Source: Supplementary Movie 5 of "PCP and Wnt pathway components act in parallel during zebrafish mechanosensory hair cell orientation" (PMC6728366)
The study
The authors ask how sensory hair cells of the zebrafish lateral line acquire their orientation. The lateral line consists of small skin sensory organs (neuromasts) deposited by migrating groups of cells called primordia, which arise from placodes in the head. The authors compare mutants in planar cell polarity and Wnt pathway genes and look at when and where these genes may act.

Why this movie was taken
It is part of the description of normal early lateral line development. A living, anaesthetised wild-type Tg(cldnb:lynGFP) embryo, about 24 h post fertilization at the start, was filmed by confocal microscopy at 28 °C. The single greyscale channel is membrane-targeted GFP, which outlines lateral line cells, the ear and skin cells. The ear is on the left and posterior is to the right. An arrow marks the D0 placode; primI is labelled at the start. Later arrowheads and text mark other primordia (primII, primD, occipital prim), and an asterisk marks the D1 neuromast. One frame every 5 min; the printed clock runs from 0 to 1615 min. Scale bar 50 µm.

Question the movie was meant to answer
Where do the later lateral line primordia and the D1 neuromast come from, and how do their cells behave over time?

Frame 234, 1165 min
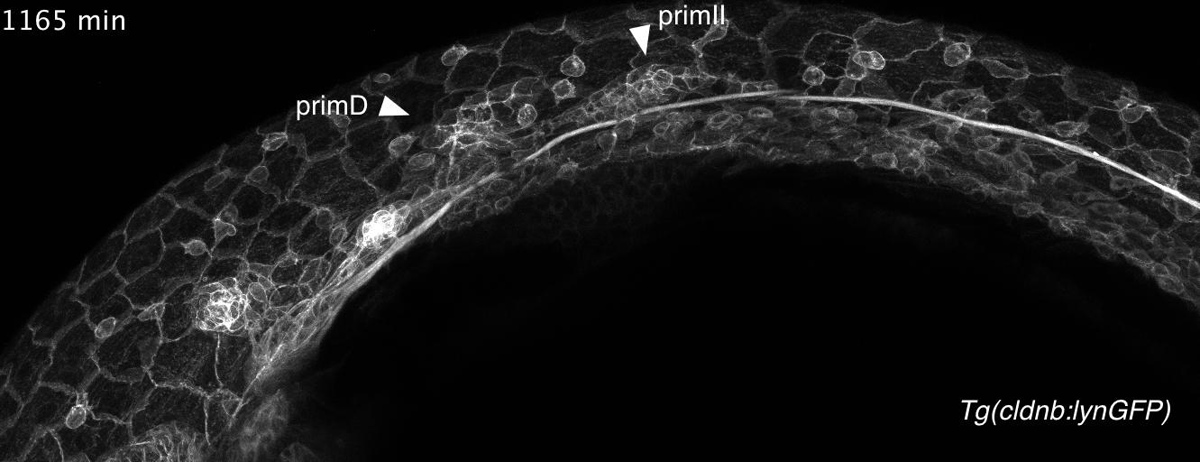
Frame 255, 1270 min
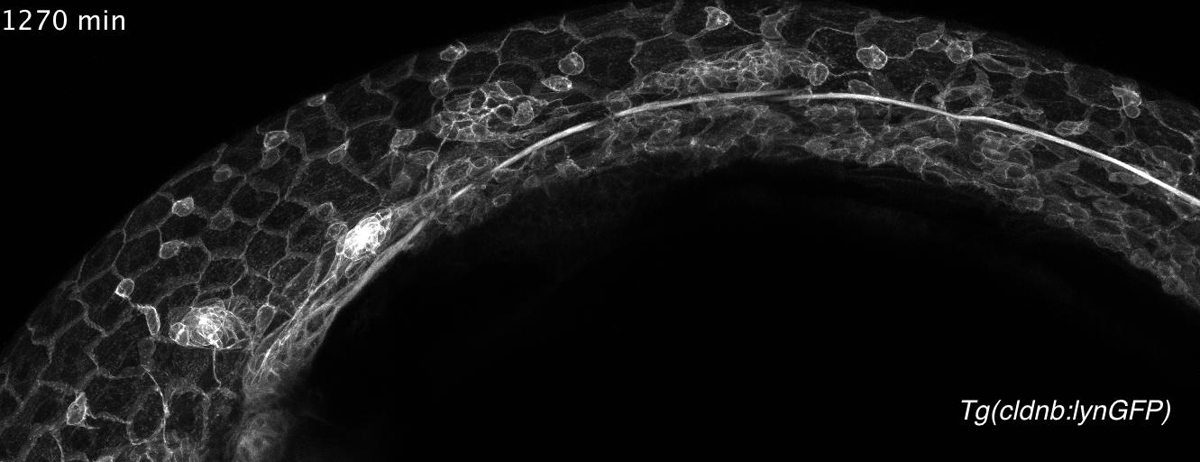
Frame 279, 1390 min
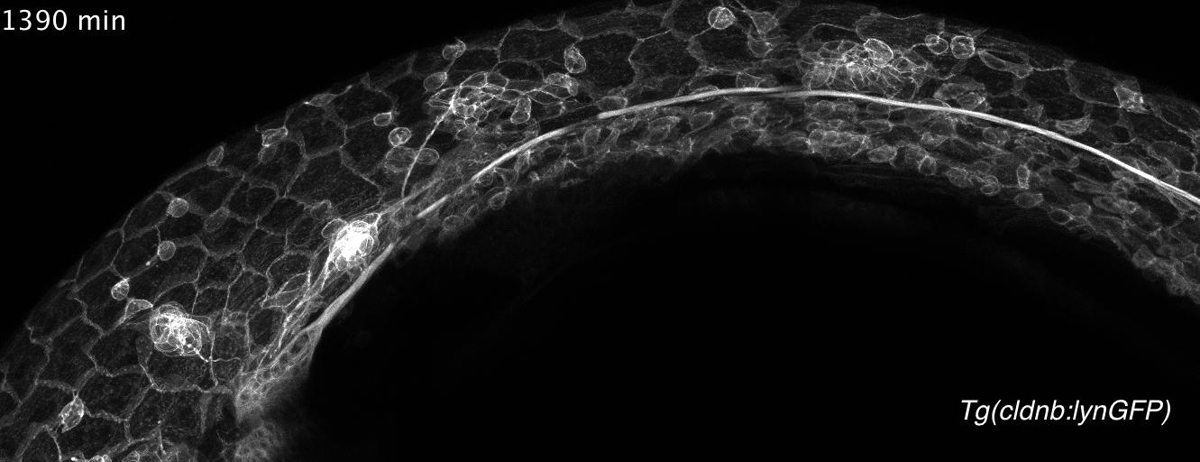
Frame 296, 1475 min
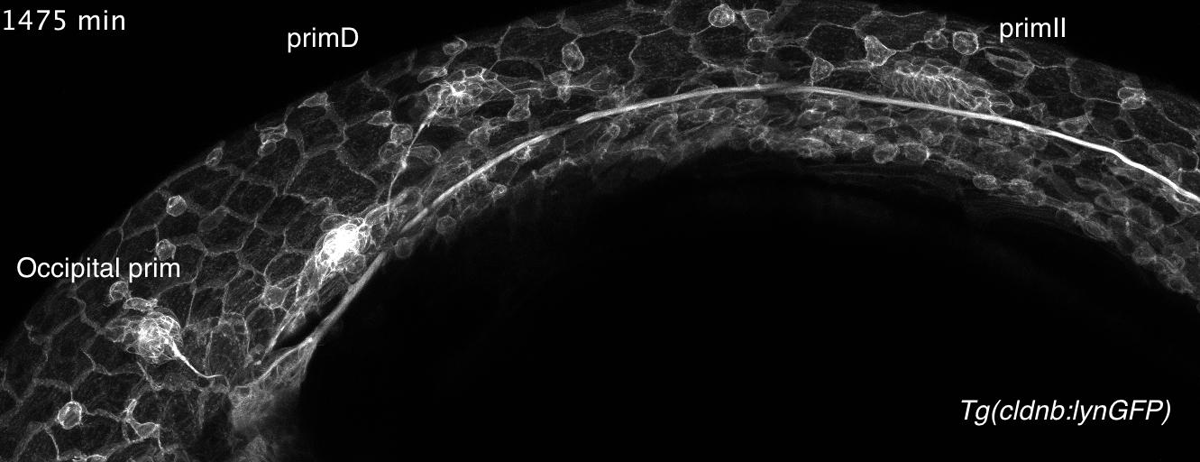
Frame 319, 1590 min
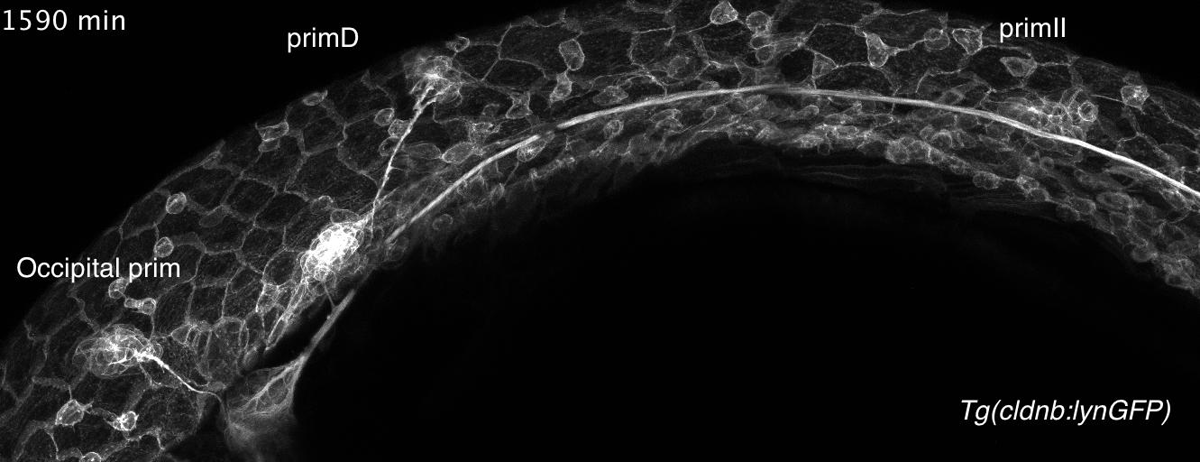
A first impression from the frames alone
The foot of the primD process stays beside D1 rather than at a fixed place on the nerve. Seen: the process first appears around 1145 min just tailward of D1. D1 keeps sliding headward until about 1250 min, yet at 1380-1615 min the foot is still at D1's tailward edge, while primD moves away and the process straightens. Inference: the proximal end may be anchored to D1 or may share its axon branch, so that D1 and primD could be wired by related neurons, with the branch point carried along. It also offers a mechanism for lengthening: both ends are held by moving cell groups. Alternatively the nerve drifts headward at the same rate as D1, so the coupling would be only apparent.

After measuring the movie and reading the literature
Fibre base follows the nerve more than D1
In one zebrafish embryo, the base of a thin fibre leading to the dorsal primordium approached the D1 sense organ and then stayed near it, mostly because it drifted headward with the main lateral line nerve while D1 slowed, so the closeness is no sign that the two are tied.

As the dorsal primordium (primD) leaves the region behind the ear, a thin bright process links it to the lateral line nerve. The first reader saw its base stay beside the D1 neuromast and proposed anchoring or shared wiring. Neither can be tested directly here: there is no single-axon label, no ablation and no second embryo. What can be tested in this one process is whether its base moves with D1 or with the nerve.

The process is real, from about 1135 min to the end, and D1's fast slide does slow near 1225 min. The distance between foot and D1 is not constant. It falls from 37 µm at frame 240 to 18 µm at frame 310, then is nearly flat to the end. So the first reader's description fits only about the last 100 minutes.

Over frames 250-324 D1 moves headward at 2.3 µm/h in x, the lower process at 4.3-4.9, and three of three dark gaps on the nerve at 4.9-6.0. The process lags the nearest gap somewhat, and gaps may be shadows whose edges shift. A better mark appears late: D1 has a stalk of its own to the nerve. In frames 292-324 its base moves at 3.4 µm/h in x, D1 at 2.0, and the process at 2.2, 2.6, 3.4 and 3.6 on successive rows nearer the nerve. The x gap from lower process to stalk base stays 18.2-19.4 µm. Away from the nerve the process moves like D1, and after frame 304 D1 and nerve can hardly be told apart, so this late test is supportive, not decisive. A skin vertex stays put in x.

The separate stalk argues, in this embryo, against one shared terminal branch; it says nothing on whether one neuron branches twice within the trunk. That these fibres are axons is inferred from continuity with the nerve and from published work: second-wave axons follow primII and primD (PMC3607791). What drives the nerve's drift is untested.

The source paper shows the process in Fig. 6n without label or comment; its text, Supplementary Fig. 6 and Reporting Summary concern other matters. The one other movie opened cannot show it.

I put a foot held by the nerve or deep tissue at about 78% and anchoring to D1 at about 10%. The claimed coupling is probably apparent; what remains is an expected nerve branch on a drifting nerve, of low interest.

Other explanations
1. Foot anchored to D1. For: nearly constant distance from about frame 304 to 324. Against: distance fell from 37 to 18 µm before that. Whole-period anchoring is unlikely; late lodging against D1 is not excluded. About 10%.
2. Process and D1 share one terminal branch. Against: in this embryo D1 has a stalk of its own about 35-41 µm headward. A second fibre hidden under saturated D1, or one neuron branching inside the trunk, is untested. About 5%.
3. Foot slips along the nerve. For: it lags gap 1 by 0.8-1.7 µm/h. Against: near-constant x gap to the stalk base in frames 292-324. About 7%.
4. Rotation or projection only. Skin and deep layers would shift differently as the embryo turns; foot, gaps and stalk base still outpace D1, but a depth difference could contribute. Not separable here.

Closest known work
Nearest, opened: PMC3607791 (review). It says second-wave lateral line axons follow primII and primD and innervate their neuromasts; primary neuromasts, counting D1, receive both waves, secondary ones only the second. Same: a fibre following primD is expected. Different: no branch-point position or drift in the passages read, and it derives D1 from the second placode, unlike the source paper. Left as new: only the description that both branch bases drift with the nerve, in one embryo.
PMC12848573, opened: axons regrowing along the nerve leave it at specific branching points marked by Schwann cells; regeneration, not embryonic drift.
The primary papers named in the review (Sarrazin 2010, Pujol-Martí 2010 and 2012) were not found by my searches and not read.

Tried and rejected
Foot tracking 30 px above the nerve before about frame 270: locks onto still texture. Gap edges as exact landmarks: they jump and widen. Curve fit to the lower nerve: left the nerve, replaced by rotated strips and a tracked stalk. Deep template patches disagreed (75 px against 10 px), not used. My first draft compared the stalk's speed along the nerve with x speeds of other parts; corrected here to x with x (3.4 µm/h). The literature searches gave no direct match.

